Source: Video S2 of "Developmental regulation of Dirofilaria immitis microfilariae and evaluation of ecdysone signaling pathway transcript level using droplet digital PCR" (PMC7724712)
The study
The authors take microfilariae of the dog heartworm, Dirofilaria immitis (Missouri strain), from dog blood, keep them in culture at 26 °C for up to 22 days under different conditions, and follow their form, their motility and the transcript levels of ecdysone signalling genes.

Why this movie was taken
It is one of four movies, one for each form the authors distinguish (microfilaria, pre-sausage, sausage, late sausage). This one shows a live larva classed as pre-sausage, the second of the four. The image is greyscale transmitted light with no fluorescent marker, in a single square panel with black bars at the sides. The scale bar appears to read 10 µm. No clock is printed, and the paper does not give the frame interval, the day of culture or the medium for this movie.

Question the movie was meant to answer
What does a larva at this stage look like, and how does it move?

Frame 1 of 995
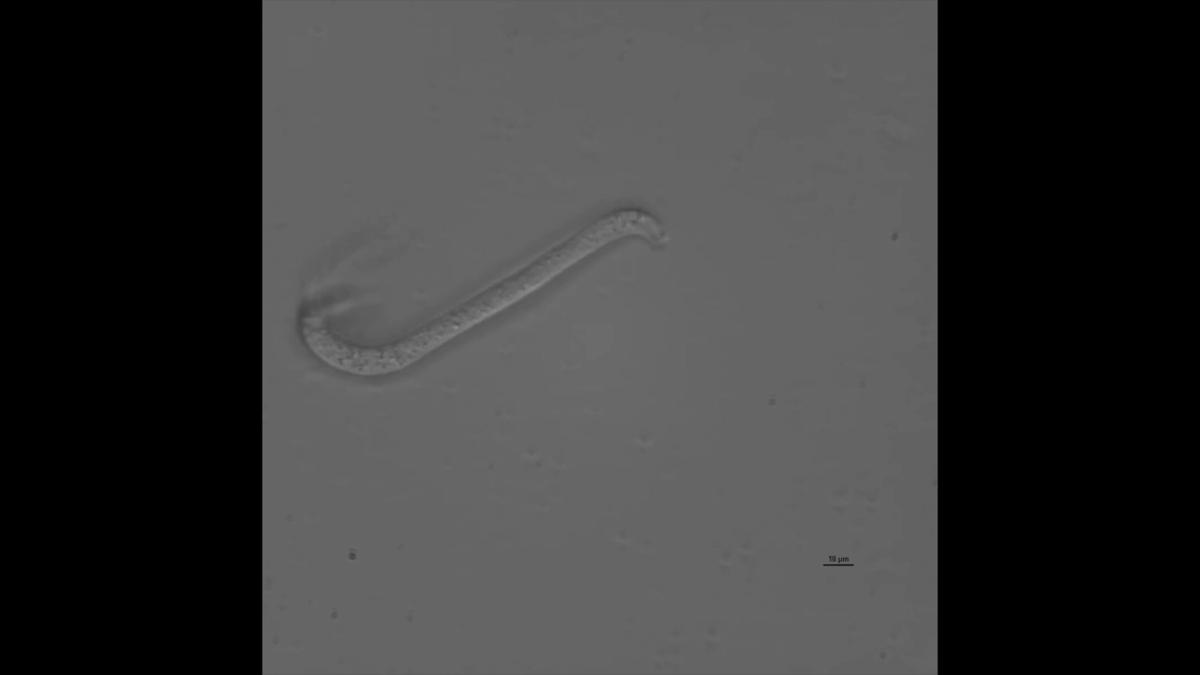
The animal is a first-stage larva of the dog heartworm, an unsegmented tube of cuticle, hypodermis, longitudinal muscle and tightly packed nuclei, with a rudimentary gut and no functioning reproductive organs. In nematodes generally, muscle on one side shortens against the pressurised body and elastic cuticle, so the larva bends rather than shortens. In dog blood the microfilaria is arrested, slender and roughly 300 µm long. In the mosquito's Malpighian tubules it resumes development and becomes the short, thick sausage form. Ecdysone signalling is a candidate regulator, and culture at 26 °C, near mosquito temperature, tests how far this can proceed outside the vector. The movie itself asks how a larva early in that change looks and moves.

Here the larva is bent into a deep curve at one end and a small hook at the other, with a nearly straight midbody, so bending is uneven along its length. It is about 8–10 µm wide at its thickest, stouter than a typical blood microfilaria, consistent with the pre-sausage class. The body is granular, probably nuclei and storage granules, and the hooked tip is clearer and narrower. The opposite end blurs, either lifted out of focus or moving quickly, so total length and head–tail identity remain uncertain. The smooth, intact outline suggests a healthy larva, but one frame cannot show motility.

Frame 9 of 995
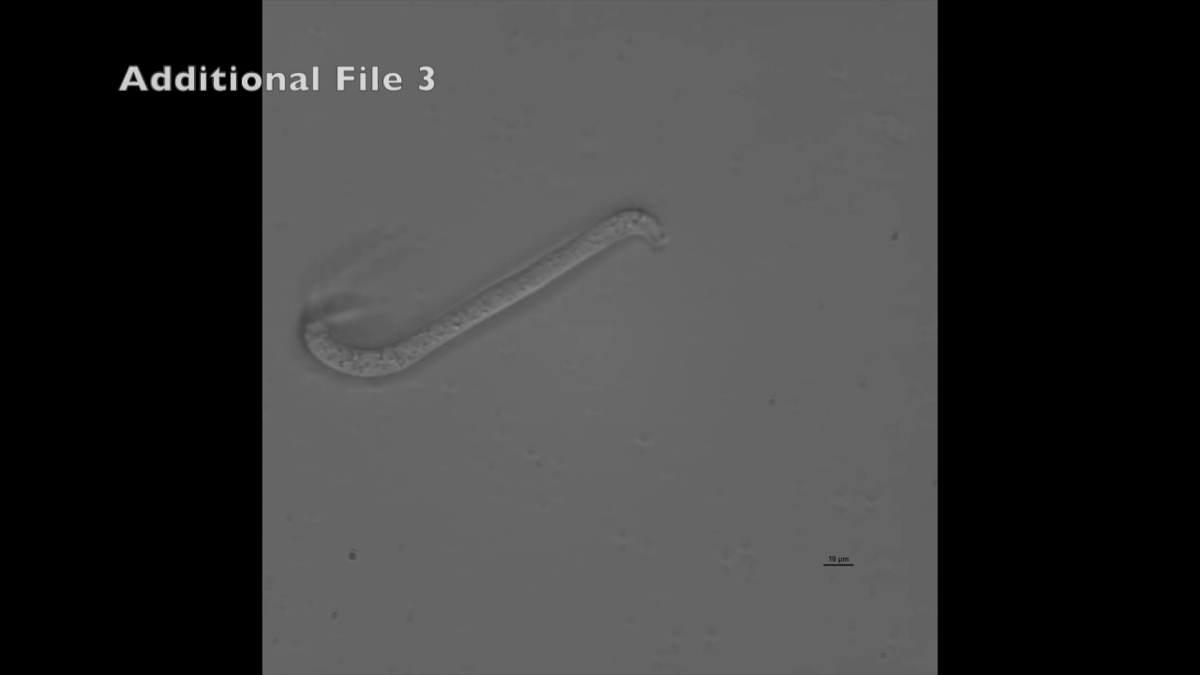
The larva mostly holds its posture over these few frames, with at most a slight adjustment at the deep bend, whose outer edge moves inward by one or two micrometres while the midbody stays straight and the hooked tip stays almost in place. A small local change like this, without the whole body drifting, probably reflects muscle tension shifting on one side of the bend, though it could also come from the body tilting slightly through the focal plane.

The blurred end keeps nearly the same faint outline from frame to frame, so of the two explanations offered earlier, lifting out of focus now fits better than fast thrashing. The larva therefore probably bends in three dimensions, with that end raised above or below the plane of the midbody. No travelling wave or forward progress is visible yet. Because the frame interval is unknown, this brief near-stillness cannot tell us whether the larva is sluggish.

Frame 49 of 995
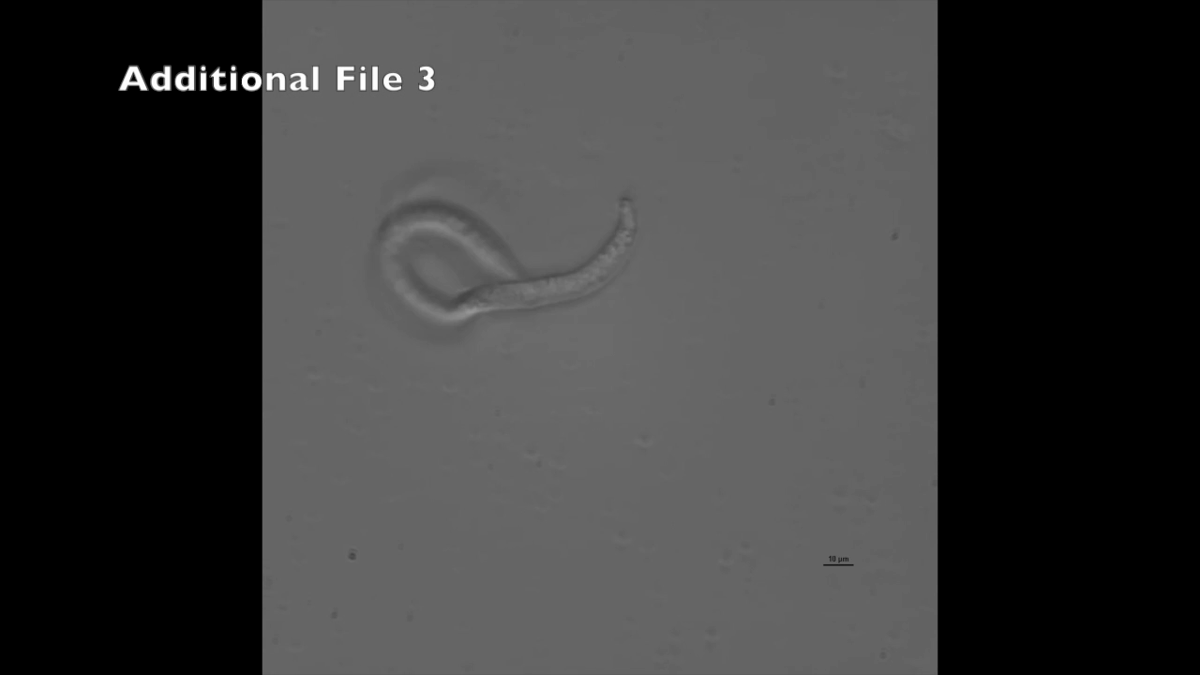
The larva breaks its pause and coils, so the earlier stillness was a rest between movements rather than paralysis. It holds its posture for roughly the first third of the interval, then the hooked tip straightens and bends the other way, while the hook's original curvature passes back along the body, peaking about 7, then 34, then 62 µm behind the tip. The reversed bend follows it inward from about 13 to 25 µm. This is a bending wave travelling from the clear tip, probably as muscle on one side relaxes and the opposite side contracts in sequence. In nematodes, forward crawling uses waves running from head to tail (PMC6173582), so the clear tip is probably the head, though one wave cannot settle it.

The far bend then tightens into a loop that crosses the body. The loop is out of focus while the tip half is sharp, supporting the earlier reading of three-dimensional bending. The tip shifts less than 20 µm, so the effort yields coiling more than travel, probably because the fluid offers little to push against. The thickened body remains flexible.

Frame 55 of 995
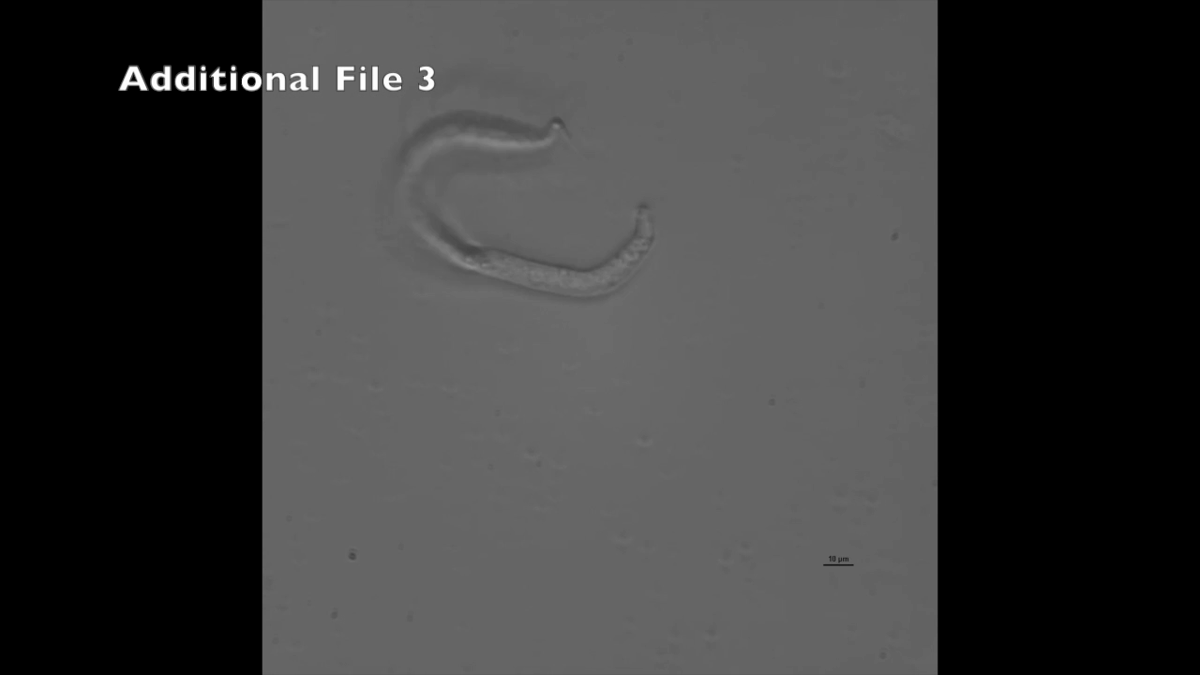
The larva uncoils into an open C, and this reveals its other end: behind the thick body is a thread-like process about 30 µm long, probably the tail. With the blunt, clear tip at the opposite end, it strengthens the earlier head assignment. In filarial larvae generally, the trunk shortens and thickens first while the slender microfilarial tail persists as an appendage. The trunk here traces roughly 160 µm, well below a blood microfilaria's length, although out-of-plane bending makes this an underestimate.

The rear trunk swings outward by tens of micrometres, mostly in the second half of the interval, while the head shifts only about 6 µm. Muscle inside the loop is probably relaxing as the opposite side contracts, helped by cuticle recoil. The tail then shows only as a short kink, probably because it bends or leaves focus. Its flicking may be passive drag, since movement of the thread alone cannot show that it contains working muscle.

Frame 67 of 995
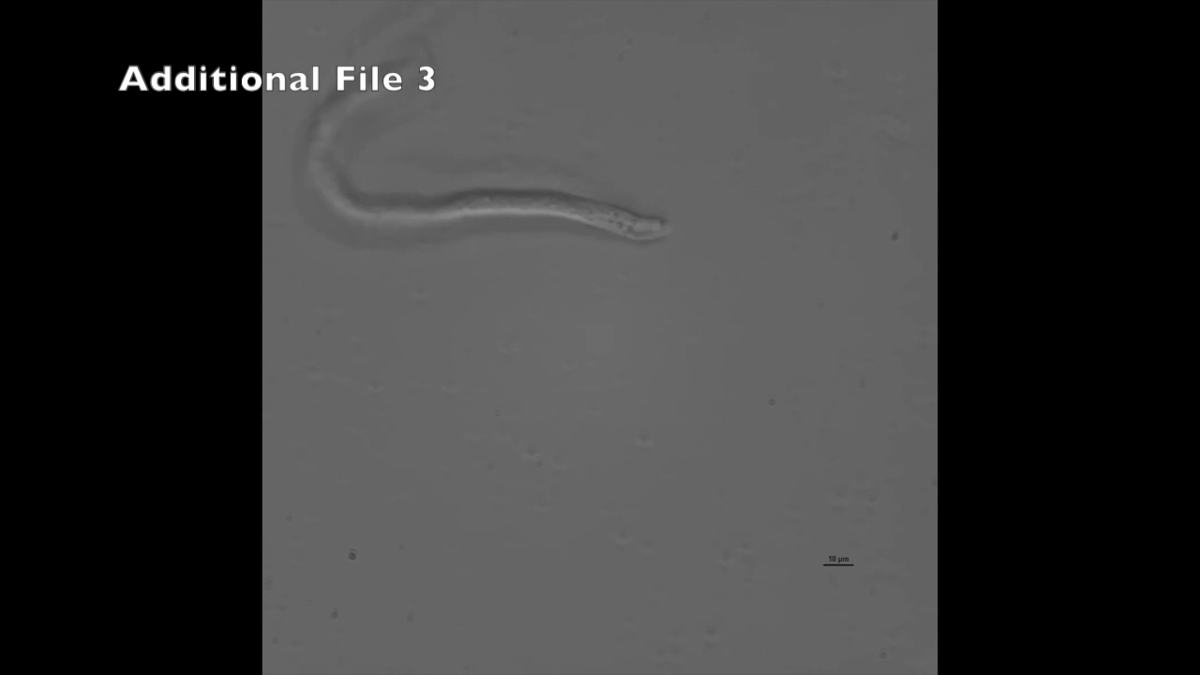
The larva opens its C into a shallow S, with the head half releasing its bend while the rear half keeps one. The trunk spreads first, then nearly pauses with the front bend still held. Next, the head third swings straight abruptly, moving the tip about 8 µm. Its front half then bows slightly the opposite way. Muscle on the inner side there has probably relaxed while the opposing muscle shortens, so front and rear are controlled separately. A reversal starting at the front is consistent with another head-to-tail wave, though it has not yet been seen to travel.

The rear bend moves about 30 µm tailward as the head reaches the other way, so this is mainly unfolding, not crawling. The rear blurs further, probably leaving the focal plane. The extended trunk traces nearly 180 µm, supporting the view that the earlier 160 µm was an underestimate.

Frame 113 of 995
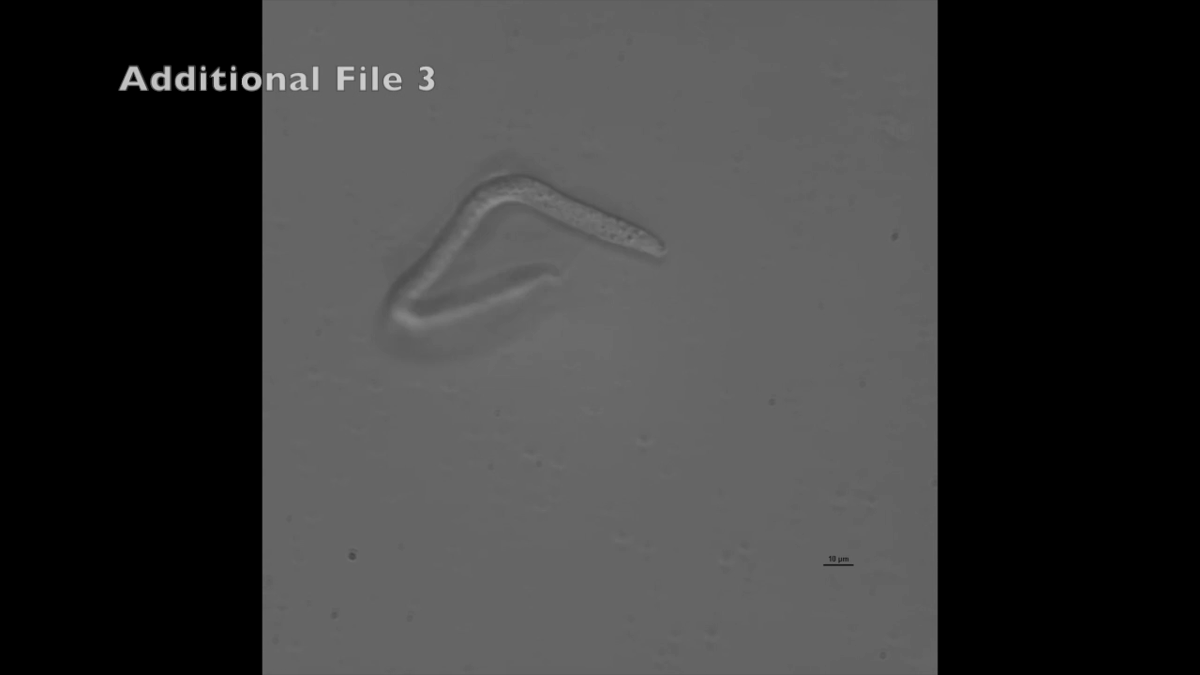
The larva raises a new bend in its midbody and lets its front hook fade, rather than passing one bend from head to tail. The slight front bow first sharpens into a hook about 20 µm behind the tip, and that hook stays there. A second bend, with the same side concave, then appears about 60 µm behind the tip while the hook is still present, with a nearly straight stretch between them. The hook flattens as the new bend deepens, and the new bend's peak ends about 53 µm behind the tip, slightly nearer the head than where it arose. Muscle in the midbody has therefore probably contracted on its own account instead of being reached by a wave from the front.

The rear bend first tightens gradually into a curl. The curl then closes into a loop in which the rear limb crosses the trunk, and the limb comes out folded to the other side, so both bends now curve the same way. Opposing muscle could have reversed it, but the crossing is out of focus, so an out-of-plane roll is also possible. The head tip ends only about 7 µm from where it began: vigorous bending still yields little travel, probably because of weak grip in fluid. The trunk again traces about 170 µm.

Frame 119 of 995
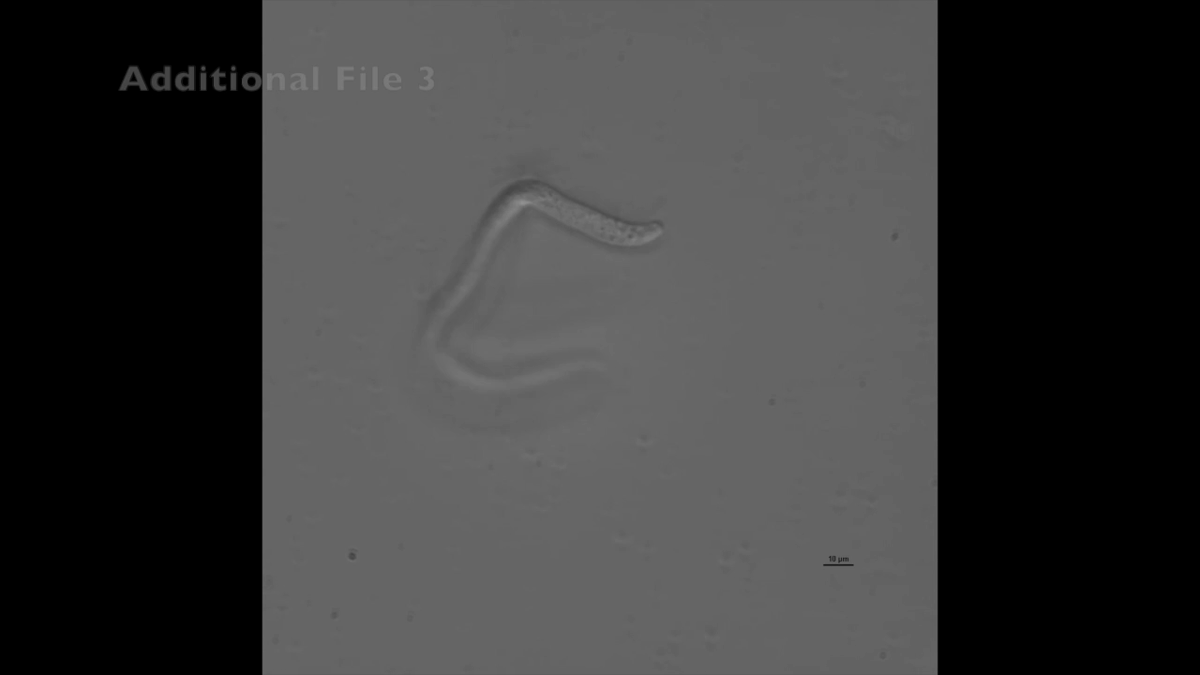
The larva curls its head the opposite way to the trunk bend behind it while its rear unfolds, so front, middle and rear are doing different things at once. The head tip curls about 8 µm, most of this early in the interval, and muscle on the newly concave side has probably contracted as the opposing strip relaxed. The curl has not yet been seen to propagate.

The older front bend tightens slightly and shifts a little toward the head, its peak moving from about 53 to 45 µm behind the tip. A bend creeping headward is the opposite of the wave that followed the first rest, and fits activity that begins behind the head and recruits muscle forward, although a change of only 8 µm is small.

At the same time the rear bend opens from roughly 35° to 65°, sweeping the visible end of the rear limb outward by about 35 µm. Muscle relaxation with cuticle recoil, or active opposing contraction, could open it. The rear also blurs further, so part of this is probably motion out of the focal plane. The larva gains no clear forward progress.

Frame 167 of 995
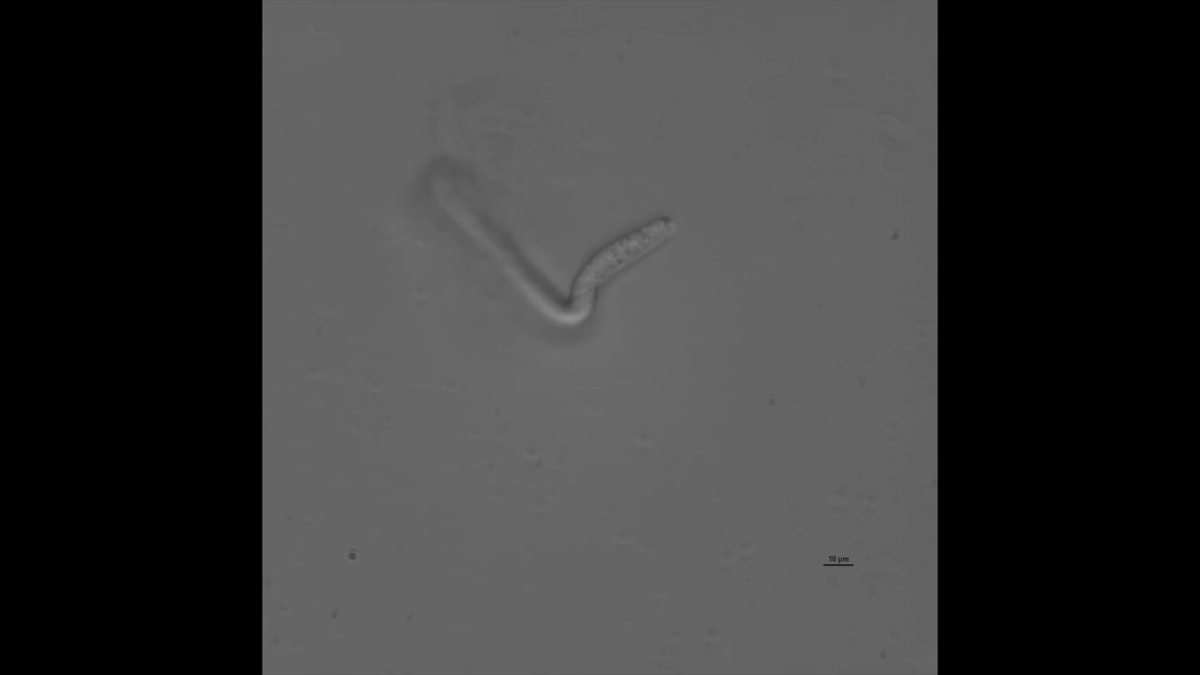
The larva throws its trunk across to the other side of its head, reversing the front bend, and the bends shift toward the head as it does so. The old front bend slides from about 45 to 35 µm behind the tip and fades. An opposing bend appears just behind it, roughly 51–55 µm from the tip, making a brief tight S, then follows it forward, reaching about 50 µm and ending near 43 µm. The head curl vanishes without visibly travelling tailward. Muscle has probably switched sides in the midbody first and then nearer the head, so bending need not start at the head. In free-living nematodes headward waves belong to backing up, but this larva does not retreat.

The rear swings across abruptly, curls into a loop, widens, then straightens away and blurs, so part of this motion is out of plane. A slight counter-bend forms again in the head third. Throughout, the head tip stays within about 8 µm. Weak grip alone may not explain that, since a free body should recoil as its trunk sweeps; the head may be lightly stuck to the glass.

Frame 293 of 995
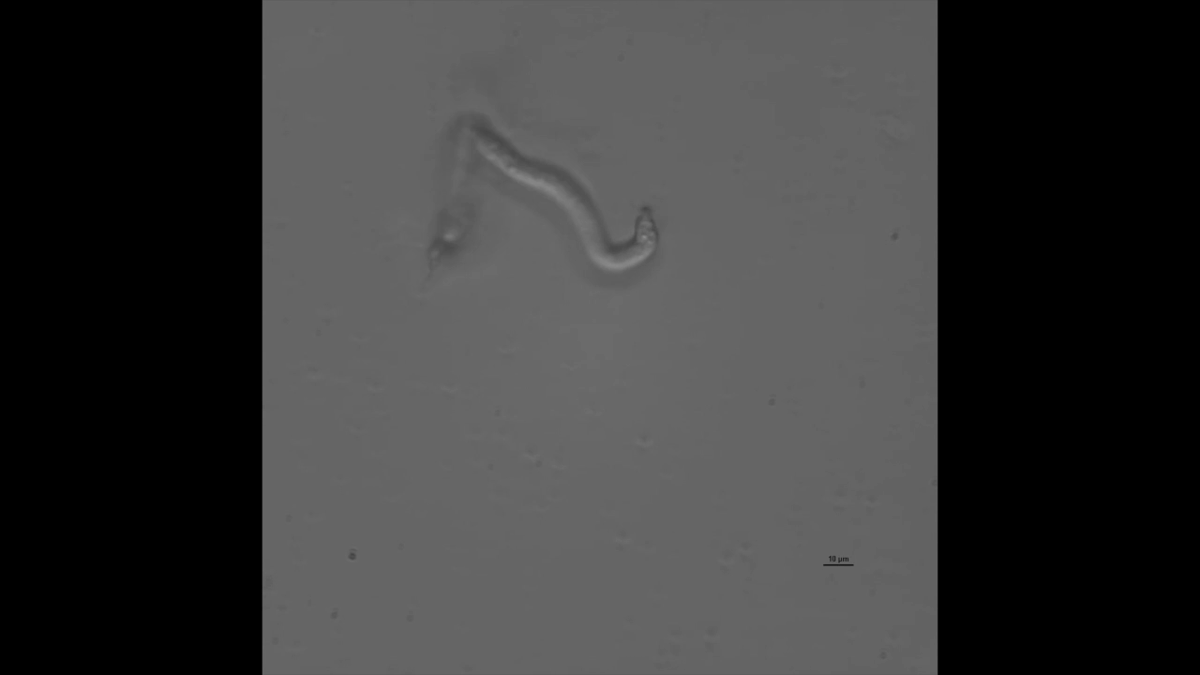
The larva slides its front bend toward its head and then holds it there as a hook. Early in the interval the bend's peak moves smoothly from about 43 to 34 and then 25 µm behind the tip, with the same side concave throughout. It then stays near 25 µm for most of the interval, ending near 20 µm. Muscle on that side has probably contracted progressively nearer the head, continuing the headward shift seen as the trunk reversed. The tip shifts only about 10 µm while its direction changes, consistent with light anchorage acting as a pivot.

Most of the body now lies in the focal plane, giving the clearest view yet of the early shortening. The trunk traces about 170–175 µm, so the short length is real and not just out-of-plane bending. The rear third is thickest, about 10 µm, and tapers abruptly into a thread of at least 25 µm, which confirms a persisting slender tail. The granules packing the trunk are probably nuclei and stores, which this contrast cannot distinguish. The rear hairpin abruptly opens, swinging the tail base about 40 µm outward, probably by opposing muscle contraction or elastic recoil. Finally the rear limb leaves focus again.

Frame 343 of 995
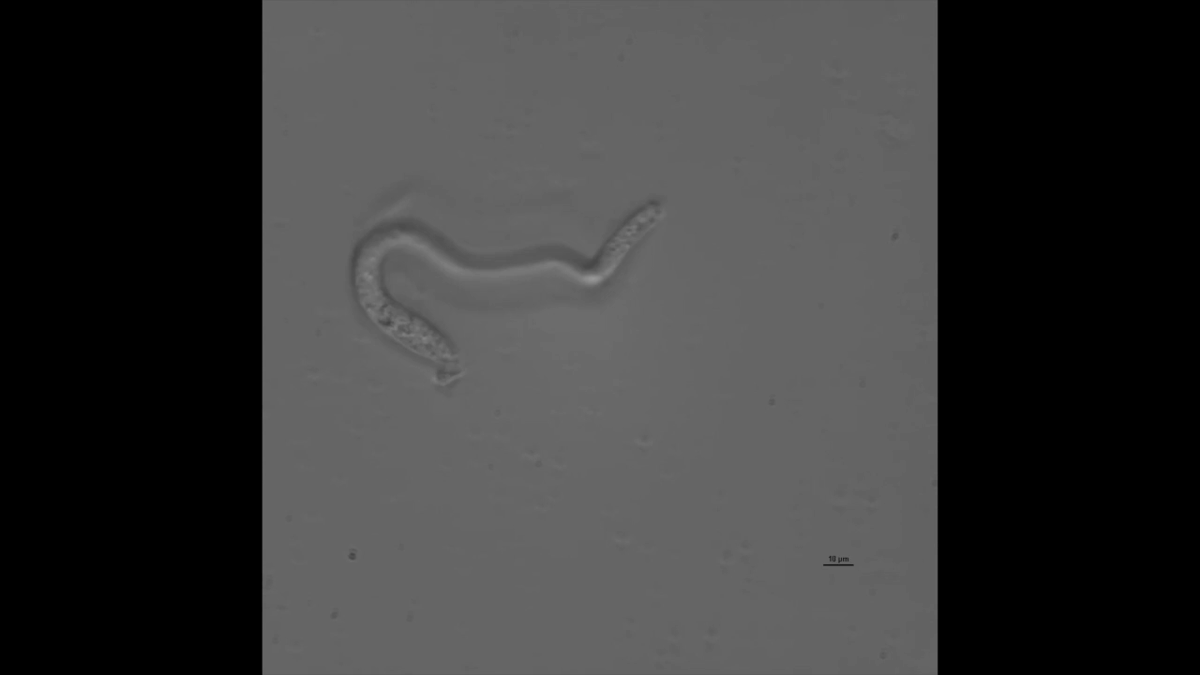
The larva folds its rear trunk forward alongside the midbody, then opens that hairpin again while its head stays put. The fold is gradual, carrying the tail base about 27 µm, and the opening is faster, returning it more than 40 µm. The rear bend stays roughly 55–60 µm ahead of the tail base and does not travel. Muscle there probably contracts locally on one side, then yields to its antagonist. The front hook stays about 20 µm behind the tip during the fold, then opens and slips tailward to about 28 µm, against the headward shift seen before. The tip moves only around 5 µm as the midbody swings past, again consistent with an anchored head.

Head and rear become sharp while the midbody blurs, so the trunk arches in three dimensions, and the midbody's thinness is partly a focus effect. The tail extends as a thread of about 30 µm, then swings opposite to the base's motion, consistent with drag, and finally shows only as a hook. A coarse hollow about 27 µm ahead of the tail base may mark the developing rectum or a large cell.

